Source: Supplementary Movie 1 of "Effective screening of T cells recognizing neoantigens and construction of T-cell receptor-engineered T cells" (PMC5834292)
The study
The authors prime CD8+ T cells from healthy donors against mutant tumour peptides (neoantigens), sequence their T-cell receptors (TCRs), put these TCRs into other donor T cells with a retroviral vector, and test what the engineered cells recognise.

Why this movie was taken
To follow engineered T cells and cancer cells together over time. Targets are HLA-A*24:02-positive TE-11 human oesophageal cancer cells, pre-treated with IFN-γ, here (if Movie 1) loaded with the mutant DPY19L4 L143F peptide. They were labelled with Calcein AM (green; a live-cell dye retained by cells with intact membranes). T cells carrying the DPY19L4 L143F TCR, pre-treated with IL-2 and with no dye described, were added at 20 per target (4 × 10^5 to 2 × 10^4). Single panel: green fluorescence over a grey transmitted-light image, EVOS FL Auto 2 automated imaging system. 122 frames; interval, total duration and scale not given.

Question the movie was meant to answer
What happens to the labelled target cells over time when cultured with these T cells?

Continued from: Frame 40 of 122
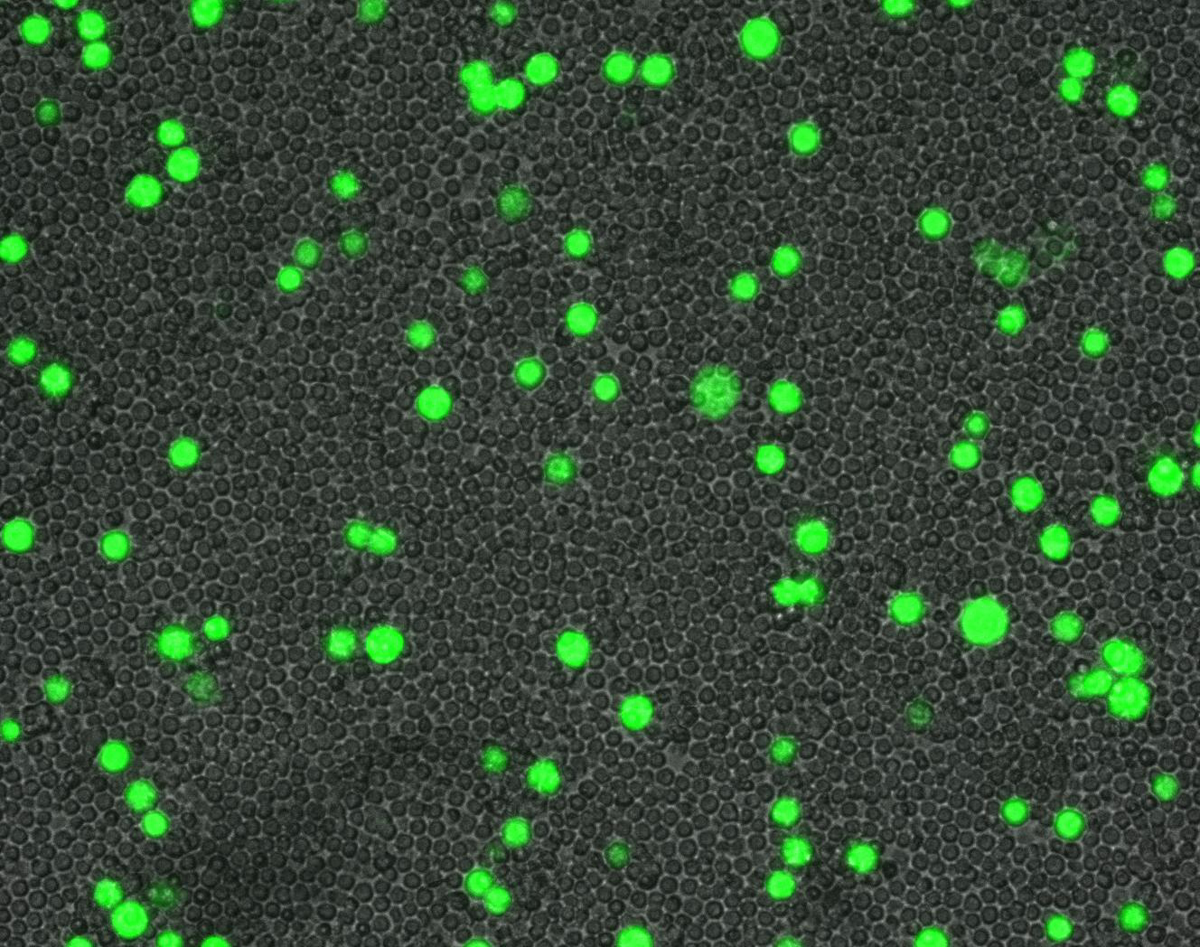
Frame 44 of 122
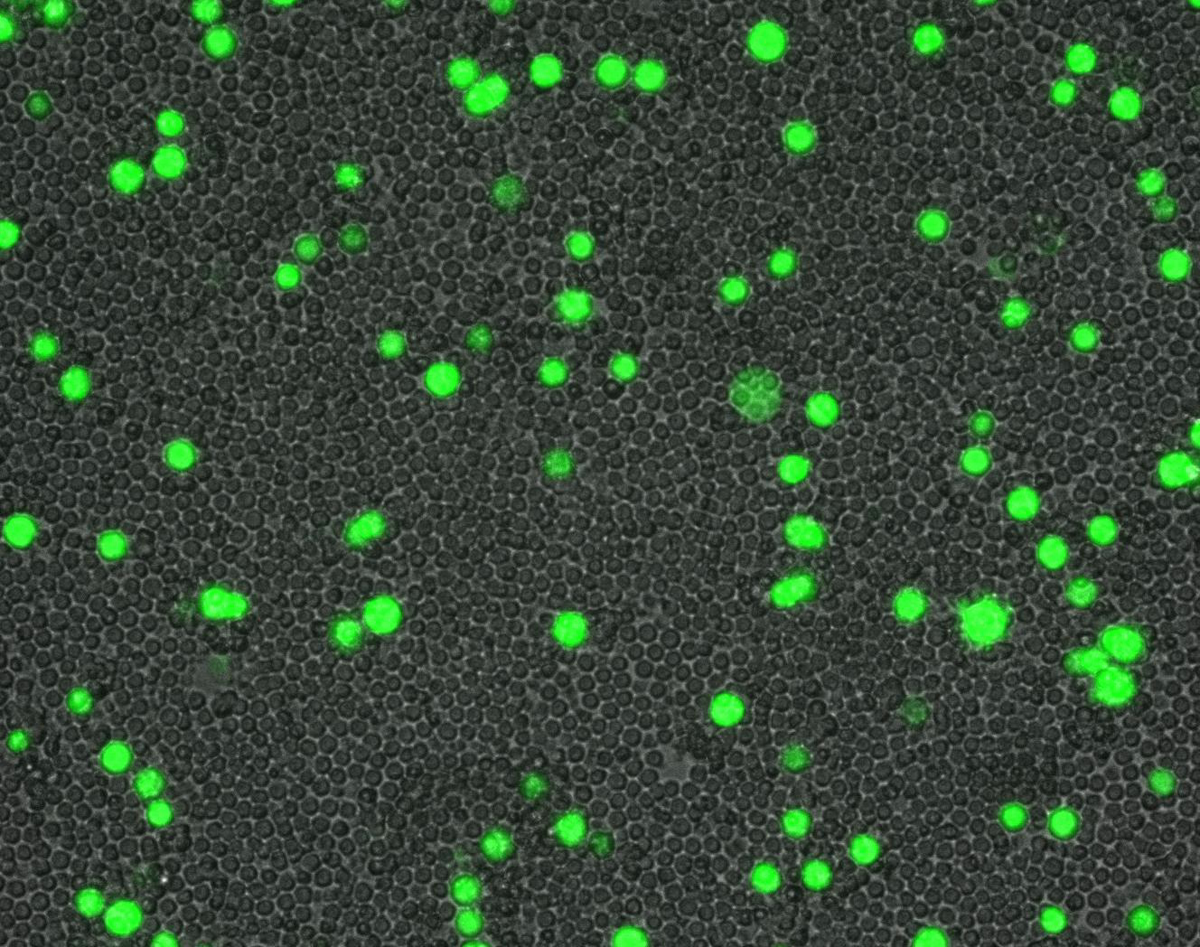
TE-11 loss begins to quicken: until now roughly one target dimmed in place every three frames, and in this interval about one does so per frame. The large central target has moved from surface damage to clear loss. Its calcein falls gradually over these frames, leaving a dim honeycomb whose rounded gaps match overlying T cells. This supports close T-cell contact and suggests slow leakage, unlike its faster upper-right counterpart, whose granular patches nearly vanish within about two frames. Targets left of centre and near the lower right also dim, and the lower-left ghosts are almost empty.

The largest bright target, at right, had widened by about a third while round and smooth; it now suddenly develops a spiky margin without obvious dye loss, and a bright target above centre roughens too. They may be starting to bleb or being pressed by T cells, so both are candidates for the next losses.

Most targets remain intact. The central targets shift together, again as if carried by the T-cell layer. The dark lower-left area disappears, so my suggestion that T cells were piling up there now looks unlikely; large clusters remain absent.

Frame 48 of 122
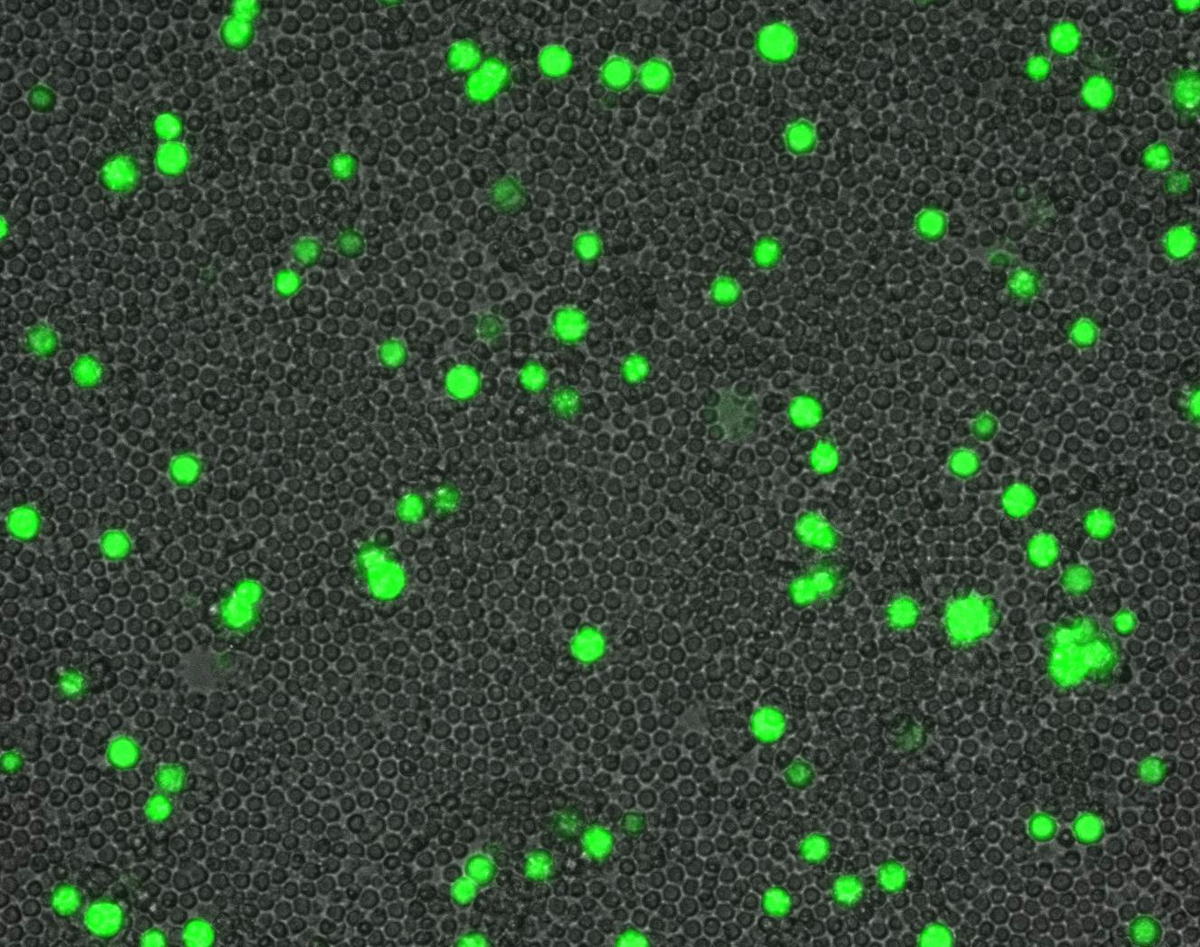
TE-11 loss is now clearly faster: about one target dims in place per frame, and the number still bright falls from about 90 to 80. Most of the starting population nevertheless retains calcein, and cells still fail singly. The large central target completes its slow decline: its dim honeycomb persists for two or three frames, then fades to a faint ghost, consistent with progressive leakage. The already dim small target left of centre also nearly empties.

New damage appears in cells touching others. Left of centre, a two-cell pair separates and one partner is left dim and granular; a small target meeting a large neighbour below roughens, as does one member of a pair right of centre. T-cell attack could do this, though overlap may exaggerate it.

Roughening does not commit a cell to rapid loss: the target above centre rounds up again, and the largest spiky target stays bright, so its surface may be blebbing or pressed by T cells while its membrane still holds dye. The nearby right-hand targets pack into a lumpy aggregate, from which a small bright body separates. Pale patches beside some ghosts may be emptied target remnants or gaps in the T-cell layer.

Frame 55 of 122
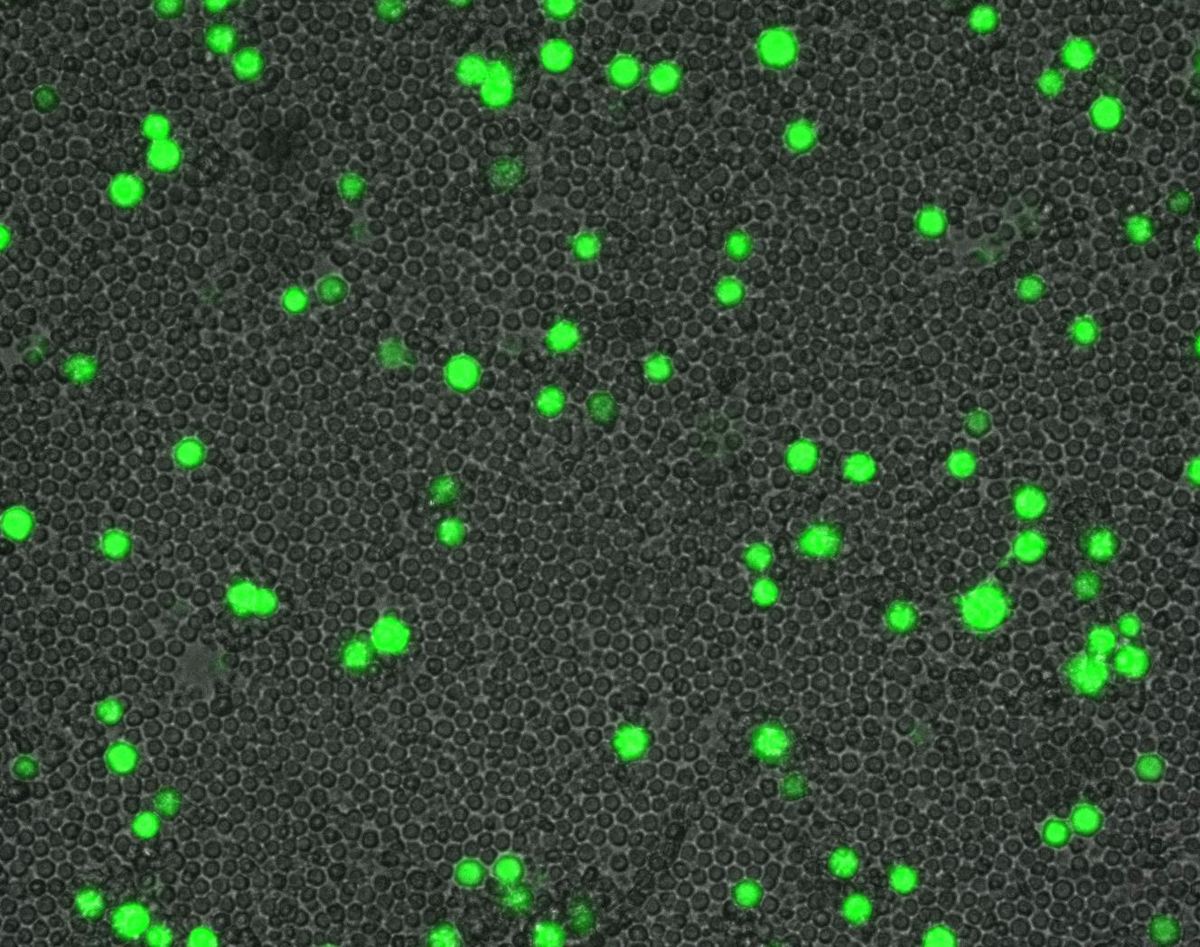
TE-11 cells continue to lose membrane integrity individually, at different speeds. A target near the left edge falls to a ghost within about two frames, suggesting abrupt permeabilisation, while one left of centre dims gradually and becomes diffuse. The granular cell in the lower group also fades, and an already dim target near the centre weakens further.

Not all irregular targets were damaged. The right-hand aggregate loosens into distinct bright cells, and the pair right of centre separates into two rounded cells that still hold dye. Much of the roughening I reported in touching cells was therefore probably overlap.

The central ghost appears briefly as a smooth pale patch with residual calcein, then T cells occupy its place. This favours a flattened, emptied target remnant that T cells cover or displace; another pale area opens beside the upper-right ghosts. The T-cell carpet is also less even than at the start, with more small dark foci. These could be T cells bunching or stacking, or debris from dead cells; no large activation cluster has formed, and most targets survive.

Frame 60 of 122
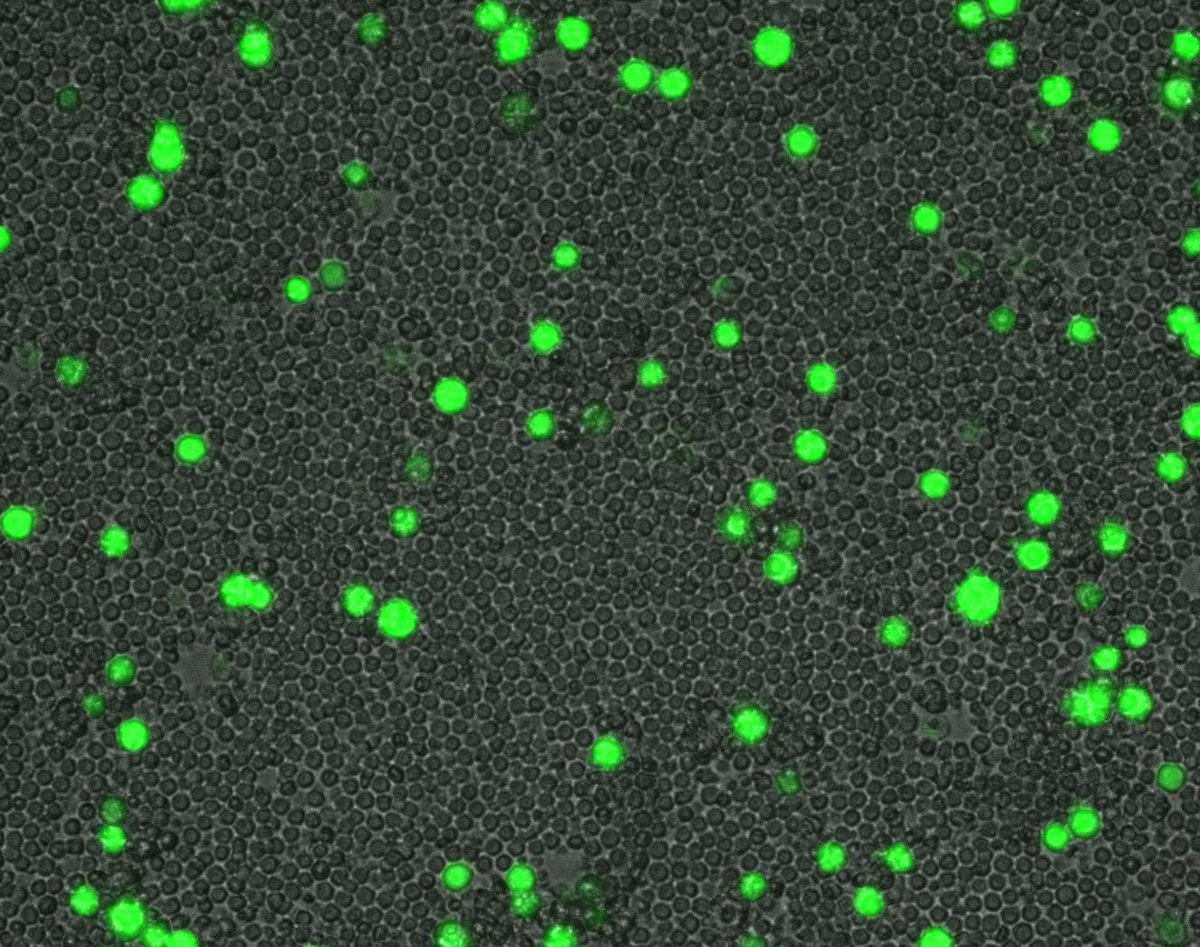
TE-11 cells are still failing one by one, and one fresh loss is abrupt: a bright target above centre becomes mottled, then a near-empty ghost within about two or three frames, while its equally exposed neighbour stays bright. That contrast suggests individual lytic hits or differing resistance, though it does not prove TCR recognition. Right of centre, a broad irregular body resolves into a dim granular cell and a brighter mottled one. Overlap had hidden one failing partner, so irregular outlines in touching cells are not always harmless.

Older casualties also empty: the diffuse target left of centre and a dim one at right almost vanish. Pale patches now open beside faint ghosts at lower right and near the bottom, supporting the idea that permeabilised targets leave flattened remnants excluding T cells. The largest target and its scalloped neighbour still hold dye, so surface distortion can long precede, or never lead to, leakage. Most targets survive. Small dark foci persist in the T-cell carpet, but none grows into a large cluster.

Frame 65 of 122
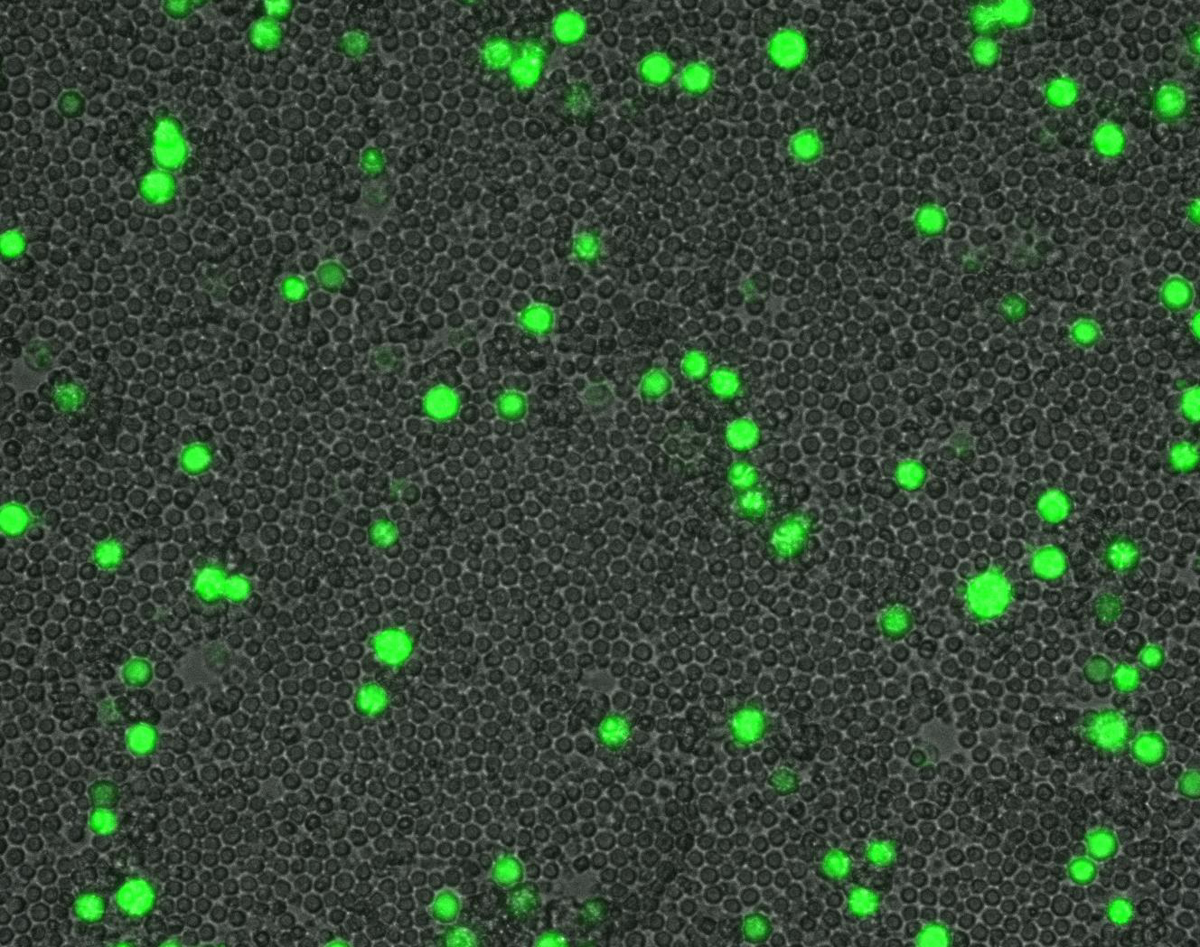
TE-11 loss in this interval is mainly the slow emptying of cells already damaged; no isolated bright target collapses abruptly as one did earlier. The granular cell near the centre and the one below and to its left fade to ghosts, while the small damaged target at upper left dims further. Once their membranes fail, these cells probably lose the remaining dye by gradual leakage.

At right, a dim body slips out of the lumpy aggregate, overlaps a small bright neighbour, then separates as a ghost, leaving the aggregate more compact. Part of what I called scalloping there was therefore probably a hidden failing cell.

Right of centre, several targets converge into a curved chain, with the failing cell overlapping its bright partner at the end. Their coordinated drift over a short range suggests that the local T-cell layer is carrying them, not that the tumour cells are migrating. Most targets retain calcein, and the T-cell carpet keeps its small dark foci without forming large clusters.

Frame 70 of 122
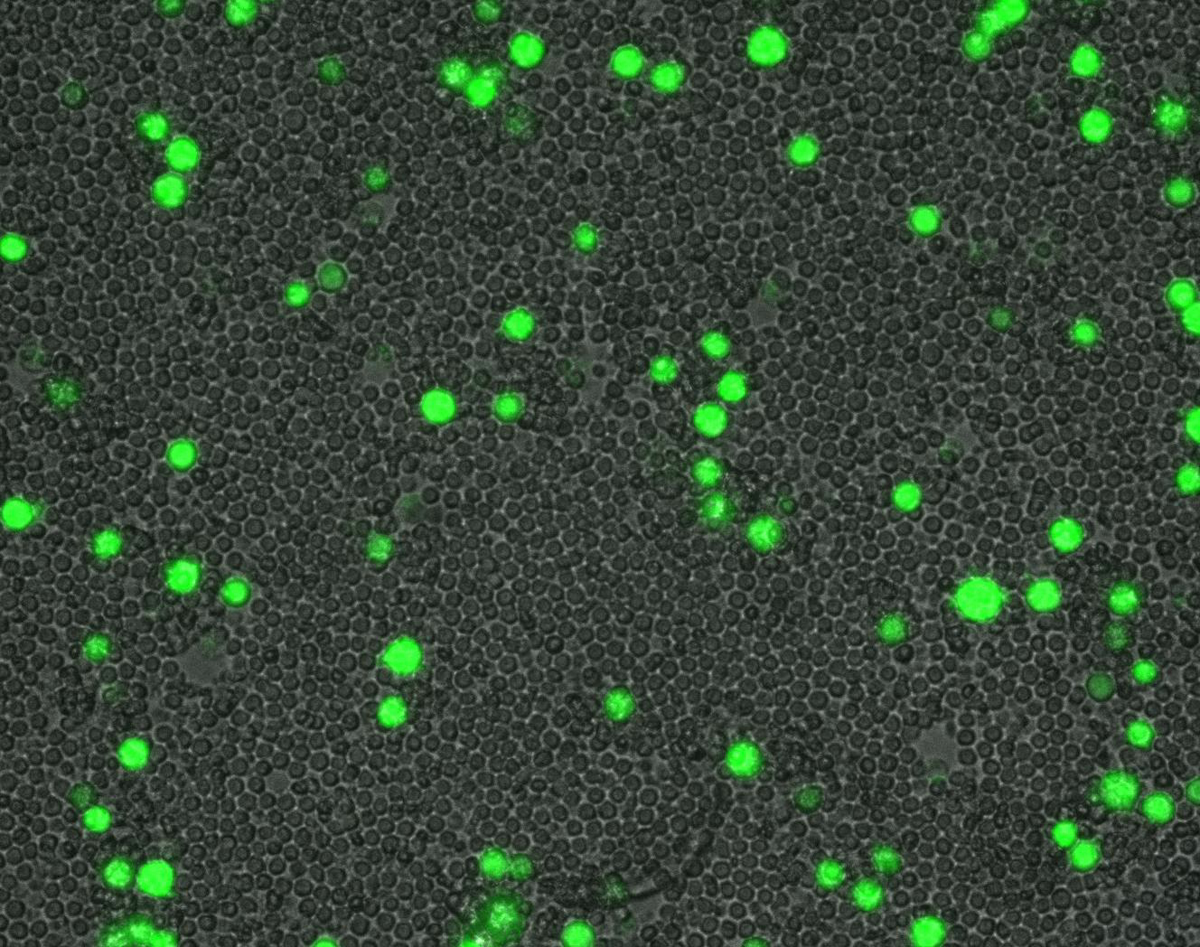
Membrane failure continues at a slow pace, and the remains of earlier TE-11 casualties are becoming easier to see. Smooth pale patches now lie beside or around many faint ghosts, including several near the centre and at right. This repeated pairing favours flattened, emptied bodies that exclude T cells over chance gaps in the carpet, although the transmitted-light view cannot exclude local T-cell withdrawal.

In the chain right of centre, the overlapping failing cell slips off its neighbour and quickly dwindles to a small ghost, while the neighbour stays bright but mottled. The next target along becomes granular and loses some dye, as does one near the upper-right edge; both are probably newly damaged. The weak cell near the left edge keeps leaking.

The stacked trio at upper left separates into round, bright cells, so overlap alone had distorted it. The largest target also remains filled. A blurred clump at the bottom assembles partly from cells carried in from outside the field, so it is not evidence of T-cell activation clustering.

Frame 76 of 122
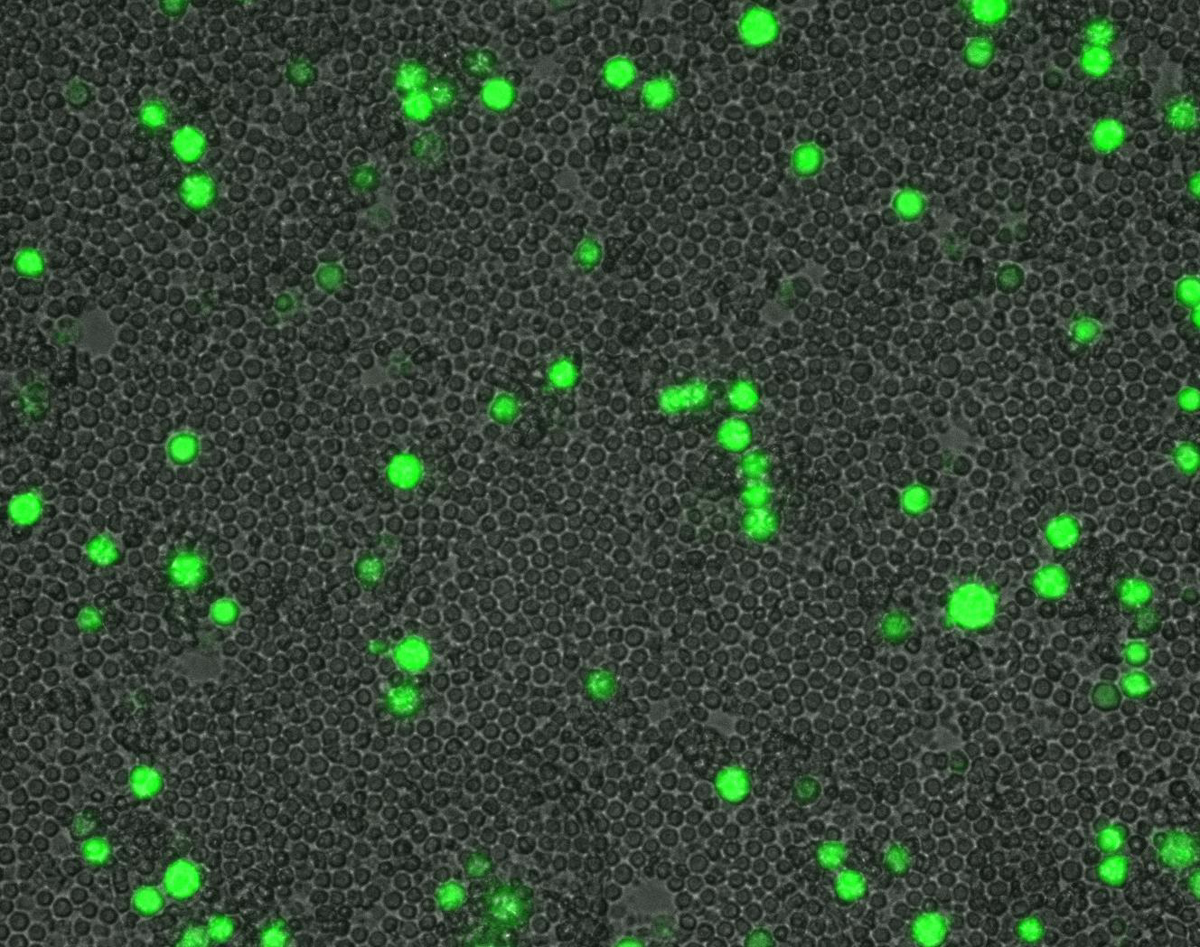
Membrane failure remains sporadic, and the clearest new casualty is a small TE-11 target at upper left, beside an older ghost. It holds its calcein for about two frames, then fades over the next three or four to a faint ghost. The older ghost hardly changes meanwhile, so leak rates differ between cells; T-cell killing is likely but not shown. The target below centre and the small one left of the largest cell become dimmer and more granular.

In the chain right of centre, the granular member I called newly damaged turns evenly bright again before looking mottled, so overlap or focus better explains it. The largest target loses its spiky margin without losing dye, so that distortion was reversible, probably from T cells pressing on it.

Pale patches open beside faint ghosts near the left edge and bottom, while the lower-right patch shrinks as T cells reoccupy it. Another patch below centre has no obvious ghost, so some may be simple gaps. Most targets remain intact. Dark foci in the T-cell carpet are more numerous, and the carpet around remaining targets is slightly darker than elsewhere. T-cell bunching or debris could explain this; large clusters are absent.

